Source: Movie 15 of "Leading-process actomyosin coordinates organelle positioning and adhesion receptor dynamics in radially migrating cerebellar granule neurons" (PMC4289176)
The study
The authors culture cerebellar granule neurons from postnatal day 7 mice, which migrate along glial fibres in the dish, and use time-lapse imaging of fluorescent probes to study organelles, cell contacts and the actomyosin cytoskeleton during migration.

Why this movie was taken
It is part of the description of untreated migrating neurons; no drug is mentioned. Red/orange is Arl13b fused to Kusabira Orange, a primary cilium marker. Green is most likely myosin II heavy chain IIB fused to Venus, as in the main text and figure legend; the movie caption says myosin II heavy chain but names the tag as EGFP-Lifeact (an F-actin probe), apparently an error. The glial fibre is not labelled. Single panel, spinning disk confocal; stacks of 13 sections over 10 µm were collected, but how they are displayed is not stated. One frame every 2 min, 7 frames, 12 min in total; the printed clock (h:min:s) runs from 00:04:00 to 00:16:00. Scale bar 10 µm.

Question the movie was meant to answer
Where are the primary cilium and the myosin II signal in a migrating neuron, and how do their positions relate to each other over time?

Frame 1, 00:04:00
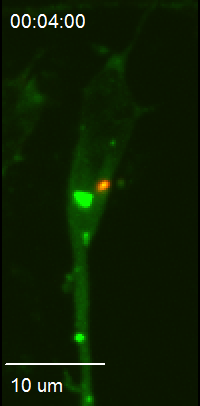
A cerebellar granule neuron migrates by extending a leading process along a glial fibre (unlabelled here) and then drawing its nucleus and soma after it in steps. In other work, the centrosome often moves into the cytoplasm ahead of the nucleus. Actomyosin pushes from the rear in some interneurons, but in granule neurons most evidence points to contraction in the proximal leading process (PMC7490296). The primary cilium grows from the mother centriole, so Arl13b also approximates centrosome position, to within about 1 µm. Myosin II heavy chain IIB, the probable second label, reports where the motor gathers, though not whether it is contracting. The movie tests whether the two move together.

Here the neuron is already polarised: a spindle-shaped soma tapers into a stout process, probably the leading one, while a much finer process leaves the opposite end. The nucleus probably fills the broad, dim part of the soma. The cilium, a single spot just over 1 µm long, sits at one side of the soma toward the stout process, close to the front of the dim region. Myosin is concentrated in a dense cluster about 2.4 µm away and 1.3 µm nearer that process, with a smaller cluster at the process base and puncta along the shaft. Cilium and main cluster are thus neighbours but separate. One frame cannot show whether the soma is advancing or resting.

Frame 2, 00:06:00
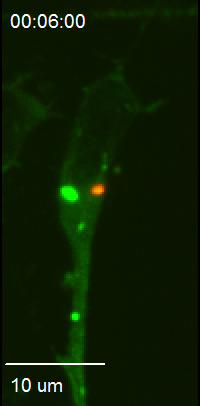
The neuron draws in at both ends while the rear wall of the soma stays almost where it was. At the back, the cone from which the fine process leaves pulls in by about 1.5 µm. At the front, the process-base cluster slips back toward the soma by about 1 µm and the brightest shaft punctum by about 2 µm. A side bulge on the shaft does not move, so the punctum travels relative to the process and the whole frame has not simply drifted. Forward migration is not yet established.

Within the soma, the cilium and main myosin cluster do not travel as a unit. The cluster slips back about 0.5 µm and more than 1 µm sideways while the cilium edges forward, so the two now sit nearly side by side, almost 3 µm apart, just ahead of the dim, probably nuclear region. The front of that region moves about 1 µm forward. Actomyosin contraction could draw the ends in, but localisation alone cannot show which myosin pool pulls; reduced adhesion or a focus change could contribute. A fine protrusion at the soma's rear lengthens, so the rear is not simply retracting.

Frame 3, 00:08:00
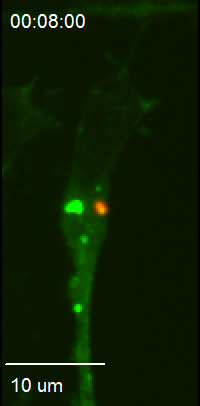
The front of the soma now moves toward the stout process while the rear stays put, so the drawing-in of the last interval partly reverses at the front. The cilium advances nearly 2 µm and the main and process-base myosin clusters about 1.3 µm each. Cilium and main cluster end up level, still just under 3 µm apart, so they now advance together, though the cilium moves slightly further.

Myosin puncta in the shaft move the opposite way: the brightest comes about 1 µm closer, shrinking its gap to the base cluster by over 2 µm. This convergence would fit actomyosin pulling in the proximal process, or transport of myosin along it; the movie cannot separate these. Cytoplasm also broadens ahead of the cilium, and the base of the process widens by about 1 µm, resembling the swelling that precedes nuclear movement in other migrating neurons. The front of the dim, probably nuclear region advances about 1 µm too. With the rear fixed, the nucleus is probably lengthening into the soma's front, unless probe-rich cytoplasm has simply drained forward from around it.

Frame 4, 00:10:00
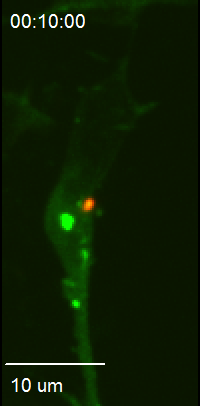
The front of the soma keeps filling toward the stout process, but the cilium no longer goes with it. The main myosin cluster and the process-base cluster each advance about 1.5 µm, while the cilium stalls or slips back slightly along the axis. The main cluster thus regains a lead of nearly 2 µm, although the two stay just under 3 µm apart. The joint advance of the last interval was therefore brief, which argues against rigid coupling between myosin and the cilium-bearing centriole.

The front of the soma also bows about 1.5 µm to one side, carrying the cilium sideways, so bending or slippage on the substrate could explain part of its motion. The main cluster rounds up and lies further from the cell edge, perhaps through repacking or rotation.

The base cluster and brightest shaft punctum converge by another 2 µm, and the process base widens. This fits continued inflow of cytoplasm, possibly drawn by proximal actomyosin. The rear barely moves, so the soma is stretching rather than translocating.

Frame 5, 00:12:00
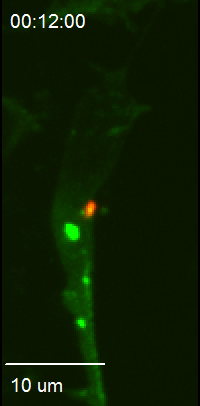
The process-side myosin now streams away from the soma, while the cilium lags. The process-base cluster moves about 2.5 µm along the process and the brightest shaft punctum nearly 2 µm in the same direction, reversing its earlier approach. They still draw together by about 0.7 µm, but only because the rear one moves faster, so sustained inward flow of shaft myosin no longer explains their convergence. Outward movement does not exclude actomyosin as the driver. In granule neurons, actin flows from the soma out through the proximal leading process, powered by myosin II, and that flow helps to position the centrosome (PMC5331215). Such a flow, bulk cytoplasmic movement or transport could each carry these puncta.

The main cluster advances about 1 µm and the cilium less than 0.5 µm. The main cluster's axial lead grows to over 2 µm, yet the two remain just under 3 µm apart, so their spacing is steadier than their alignment. The cilium also looks longer, perhaps because it has tilted into the imaging plane.

The bowed soma front straightens and narrows, and a side bulge shifts down the process. The front of the dim, probably nuclear region moves about 1 µm forward and reaches the level of the cilium, while the rear edge follows only slightly, so stretching still exceeds translocation.

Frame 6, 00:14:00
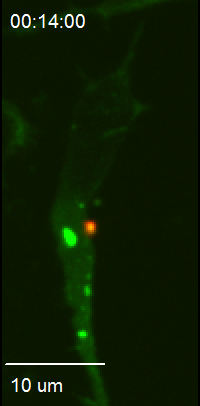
The cilium now pulls away from the nuclear region: it advances nearly 2 µm toward the stout process, while the front of the dim, probably nuclear part of the soma hardly shifts and is left about 2.5 µm behind. The main myosin cluster moves only about 0.6 µm. Its lead falls to about 1 µm and the gap between them to about 2.3 µm, so the nearly constant spacing noted earlier does not hold. A small myosin punctum that lay beside the cilium slips back about 0.6 µm, so this local myosin does not travel with it either. Microtubule-based pulling on the centriole could explain such a separate step, but microtubules are not labelled. The cilium also looks rounder, probably because it has reoriented.

The process-base and shaft puncta each move about 1 µm away from the soma, keeping their spacing. Their convergence has stopped, which fits shared forward flow, whether actomyosin-driven or cytoplasmic, better than contraction between them. The side bulge merges into a longer swelling of the process, while the rear barely shifts. Cytoplasm and cilium are therefore moving into the swelling ahead of the soma's bulk.

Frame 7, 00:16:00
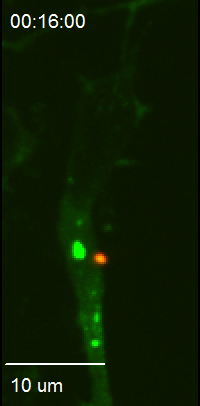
The cilium makes its largest forward step yet and passes the main myosin cluster. It moves about 3 µm along the axis, against about 1.4 µm for the cluster, so it now leads by nearly 1 µm although the two stay about 2.3 µm apart. The step is too long for turning of the cilium alone, so its centriole has probably advanced. The lead itself is within the length of a cilium and does not prove that the centriole has overtaken this myosin. A separate pull on the centriole, perhaps through microtubules, is plausible, but flow could contribute: the process-base cluster and a nearby side bulge advance almost as far.

The base cluster moves about 2.7 µm and the leading shaft punctum only about 1 µm, so their convergence resumes with both still heading away from the soma. That again fits uneven forward flow, possibly of actomyosin, better than contraction drawing shaft myosin back. The process also thickens further along. The whole front shifts about 1 µm sideways, suggesting bending.

The soma's rear hardly moves, and the front of the dim, probably nuclear region advances less than 1 µm while the soma narrows around it. The cilium is now about 5 µm ahead of that region, and the nucleus as a whole has not visibly moved.

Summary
Granule neurons migrate along glia by extending a leading process and then bringing the nucleus and soma forward. The centrosome and a cytoplasmic swelling often move first, and in granule neurons actomyosin in the proximal leading process is thought to supply force (PMC7490296). This movie appears to show that preparatory phase, assuming the stout process is the leading one. Between 00:04 and 00:06 the trailing cone and the process contents drew in toward the soma. At 00:08 the cilium and main myosin cluster advanced together and the process base began to swell. At 00:10 the cluster kept going while the cilium stalled and the soma front bowed. At 00:12 cytoplasm and process-side myosin moved along the process. By 00:14 the cilium was catching up and leaving the nuclear region, and by 00:16 it had passed the cluster. Overall the cilium advanced about 7 µm, the main cluster 5 µm and the process-base cluster 8 µm. The front of the dim, probably nuclear region moved about 4 µm, while the rear scarcely moved. The cell, and perhaps the nucleus, therefore stretched forward without clear translocation. The cilium's mean speed, about 0.01 µm/s, resembles that reported for centrosome and microtubule movement in these neurons (PMC5331215). Forward actomyosin flow, contraction, microtubule pulling and cytoplasmic flow remain possible drivers, because none was measured.

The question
The movie answers this partly. The cilium and brightest myosin cluster both lie on the stout-process side of the soma, at or ahead of the probable nuclear front, with smaller myosin clusters in the proximal process. The cilium stays within about 2.5 µm of that front until 00:14 and is about 5 µm ahead at 00:16. Cilium and main cluster stay neighbours, roughly 2.3–3 µm apart centre to centre, but their order changes. Myosin leads at 00:04, they are level at 00:08, myosin leads again at 00:10–00:14, and the cilium leads at 00:16 by less than 1 µm. Both advance, without fixed coupling. The study's own Lifeact recording shows bright ruffled edges and no comparable cluster, which favours myosin as the second label; the dense cluster could still be partly an overexpression aggregate. One cell, 12 minutes and an unlabelled nucleus prevent general or causal conclusions.

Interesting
1. The process-base cluster and shaft punctum close from about 10 to 2.6 µm, first approaching each other and later both moving away from the soma. This could mean local contraction followed by the myosin-driven outward actin flow known in granule neurons (PMC5331215), or by cytoplasmic flow. I am confident of the convergence if the puncta are the same, but unsure of its cause. Faster imaging with an inert cytoplasmic tracer and acute blebbistatin would help.

2. The side protrusion and rear of the soma stay nearly fixed while the front of the dim region advances about 4 µm and the soma narrows there. The nucleus may be drawn out against a rear adhesion, or cytoplasm may have drained from around it. The lengthening is clear; the anchoring and the nuclear shape are guesses. A nuclear label, adhesion labelling and laser cutting of the protrusion could test them.

3. The cilium lies within the soma's outline at 00:04 but at or beyond its edge at 00:14–00:16. In postnatal rostral migratory stream neurons the cilium emerges from the cell surface during swelling formation, before the nucleus moves (PMC9658458). The same may happen here, or rotation may simply have carried it there. Confidence is low, since the display method is unknown. A membrane label with three-dimensional imaging, or a pH-sensitive ciliary probe, would distinguish these.

